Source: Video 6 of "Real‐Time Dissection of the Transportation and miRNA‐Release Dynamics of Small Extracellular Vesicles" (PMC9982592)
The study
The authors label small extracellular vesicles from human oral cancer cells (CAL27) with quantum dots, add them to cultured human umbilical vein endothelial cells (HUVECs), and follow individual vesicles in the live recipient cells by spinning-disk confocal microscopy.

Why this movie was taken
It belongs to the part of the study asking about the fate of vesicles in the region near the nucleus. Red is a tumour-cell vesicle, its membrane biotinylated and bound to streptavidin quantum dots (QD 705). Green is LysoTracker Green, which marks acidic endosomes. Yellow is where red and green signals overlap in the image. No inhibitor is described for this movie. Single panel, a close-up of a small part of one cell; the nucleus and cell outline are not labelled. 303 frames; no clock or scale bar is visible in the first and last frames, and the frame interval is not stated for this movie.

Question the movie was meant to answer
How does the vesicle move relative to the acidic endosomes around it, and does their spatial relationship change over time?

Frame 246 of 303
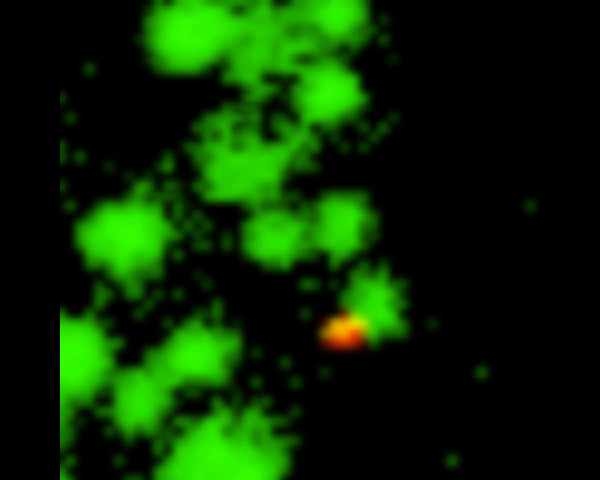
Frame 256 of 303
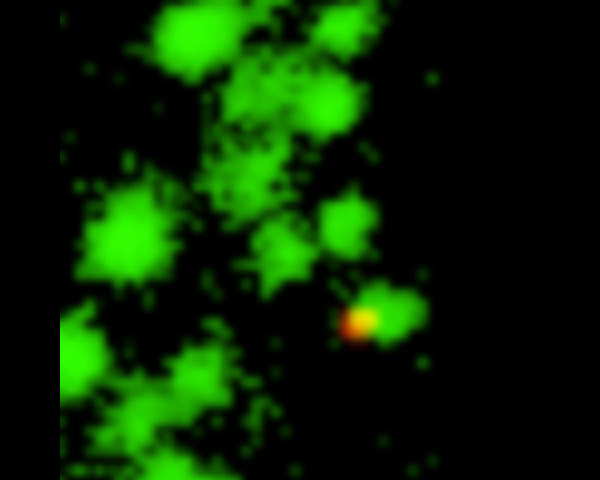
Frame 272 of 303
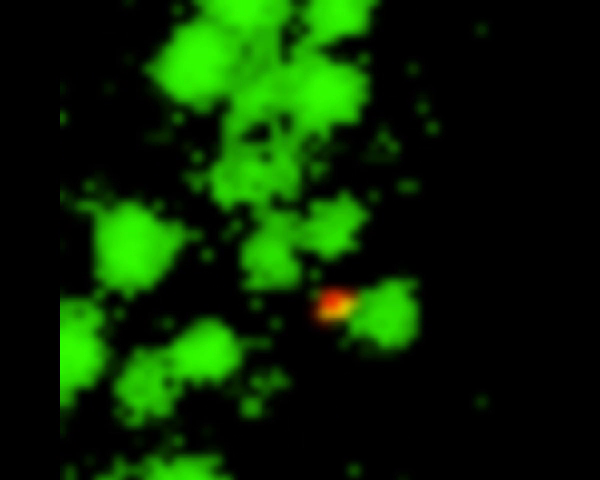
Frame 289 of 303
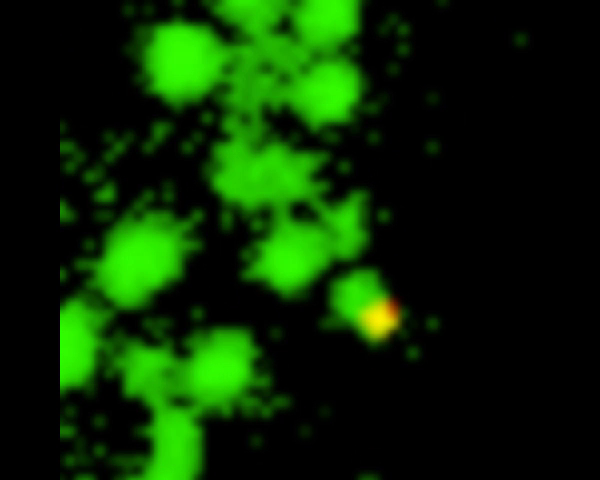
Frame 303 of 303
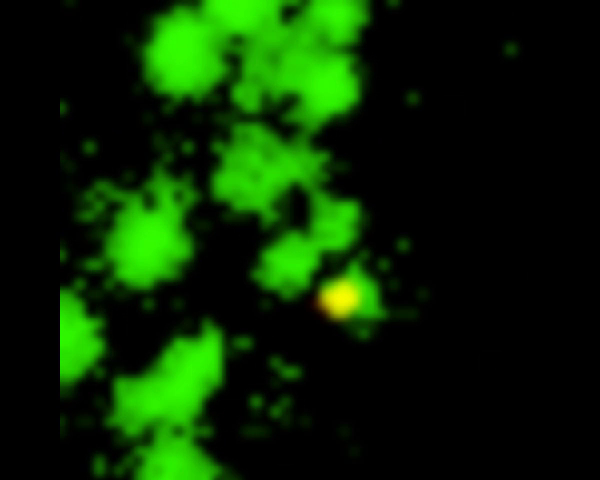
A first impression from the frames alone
The vesicle crosses the endosome while staying covered by LysoTracker, instead of sliding round its rim. Seen: at frames 285-294 the vesicle lies on the outward flank. By 303 it lies on the opposite side, at the brightest remaining LysoTracker, with a small tapered remnant of the endosome beside it. My notes record near-complete overlap throughout and the largest step at about 299-302. Earlier changes of side (267-283) passed along the rim with overlap rising and falling. Inference: the association changed, either because the carrier joined the endosome's lumen and moved inside it, or because the acidic centre moved to the carrier. Stacking in depth, with one body passing over the other, would look the same.

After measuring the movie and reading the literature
Vesicle swaps sides of an acidic endosome
In the last few seconds of one movie, one tumour-cell vesicle changes sides across the image of one small acidic compartment while overlapping it; the flat movie cannot tell passing through it from passing over it, and the paper's own figure shows this ending as the vesicle being enveloped.

This report concerns one crossing, by one vesicle, on one endosome, in one movie. What would decide its cause - depth, a labelled membrane, content transfer, longer following - cannot be measured here. So the mechanism is untested.

Seen: near the end, a vesicle touching a small acidic endosome ends up on its other side. With the two display colours separated and neighbouring endosomes cut off, it sits about 0.25 um right of the LysoTracker centroid to frame 298, within 0.08 um at 300-301, and 0.2 um left at 302-303. A separate segmentation agrees. In frames 240-303 it comes within 0.15 um of the centre in a single frame, 301; the previous side change passed at 0.35 um or more. The vesicle moves about 0.6 um, the acidic body about 0.17 um.

Against the first description: overlap was not near-complete throughout. Green under the vesicle was 0.54-0.83 of the body's bright level at 285-297 and reached 0.96-0.99 only at 301-303. Nor does the vesicle mark the brightest LysoTracker; other parts of the body are as bright or brighter.

Against a clean event: the file was time-resampled, and frames 299-300 look like blends, leaving about four real exposures. The endosome touches its upper neighbour at 298-300 and looks smaller afterwards. The final offset equals the largest jitter step of a reference endosome.

Inferred: the likeliest reading, about even odds, is an attached pair turning or passing over each other in depth. Against that, the vesicle's spot neither dimmed nor clearly broadened during the crossing, though this is a weak test. Entry into the lumen, about 0.3, fits the completed overlap equally well, but a bead rolling over a sphere would also cross its projected centre.

The source paper already shows the ending. Figure 6b has snapshots before and after the side change and one probably just beyond the last frame, with the acidic body wholly under the vesicle. The authors call this envelopment, in 24 vesicles. Figure S7 adds LAMP1 and Rab7 overlap in fixed cells; Figures 7 and S9 follow later miRNA release. None of these describes the crossing. None of the 3 other movies opened (S7-S9) records an entry, so repetition is untestable.

Late endosome-lysosome kissing and fusion are well documented with transfer dyes (PMC5026700). What remains new is one ambiguous projected route.

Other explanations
1. Carrier fused with, or was taken into, the endosome and the vesicle moved inside (about 0.3). For: overlap completes only at the crossing (0.96-0.99 at 301-303); no sign of defocus (weak); Fig 6b's 174.76 s panel, probably just after the movie ends, shows a compact body wholly under the QD. Against: no membrane or content readout; stacking gives the same overlap; three frames of full overlap only.
2. The acidic body remodels against its upper neighbour and its centroid shifts under the vesicle (about 0.12). For: contact at 298-300, area 0.80 to 0.59 um2. Against: the QD moves 0.6 um and the green centroid only about 0.17 um.
3. Display artefact, i.e. frame blends or a lag between colours (about 0.08 as the whole explanation). For: blends at 299-300; at 0.15-0.18 um per frame a one-frame lag would give an offset as large as the final one. Against: the offset stays at 0.21 um at 303 when the step has fallen to 0.05 um. Bleed-through is unlikely: the QD is plain red early in the movie and unmixed green dips under it at 291-292.
Acid centre moving to the vesicle: came out against, since green is a plateau.

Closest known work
Nearest: PMC9982592 (source, opened): same event shown as envelopment; all that is left as new is the route in projection (rim, then centre, 1 event). PMC5026700 (opened, passages): live kissing and full fusion of late endosomes with acidic endolysosomes in NRK cells, LysoTracker Green used; same class of process, but content dyes prove transfer there and not here. PMC11498936 (opened, passages): slow heterotypic late endosome-lysosome fusion over 90-250 s (n = 25) in mouse yolk sac cells with contents mixing; far larger organelles, no particle crossing in the passages read. PMC6256031 (opened, passages): QD-labelled reovirus reaching LysoTracker compartments over time; no crossing in the passages read. PMC5638882 (opened, passages): gold nanorods report rotation of endocytic carriers; makes rotation plausible, different cargo. PMC8186482 and PMC3200357 (abstract openings only): late endocytic tethering, kiss-and-run and dextran transfer.

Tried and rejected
Colour bleed-through (unmixing, G/R 0.2; rejected). Whole-field drift (at most about 3 px near the end against 39 px; rejected). Acid peak following the vesicle (no distinct peak). Neighbour-merging in segmentation (re-measured with neighbours cut; side change survives). Frame blending as whole explanation (present, but 297 and 302-303 differ anyway). QD dimming or broadening as a sign of depth change (none beyond earlier range; weak test). S7 as a replicate (colours mix and entry not recorded).

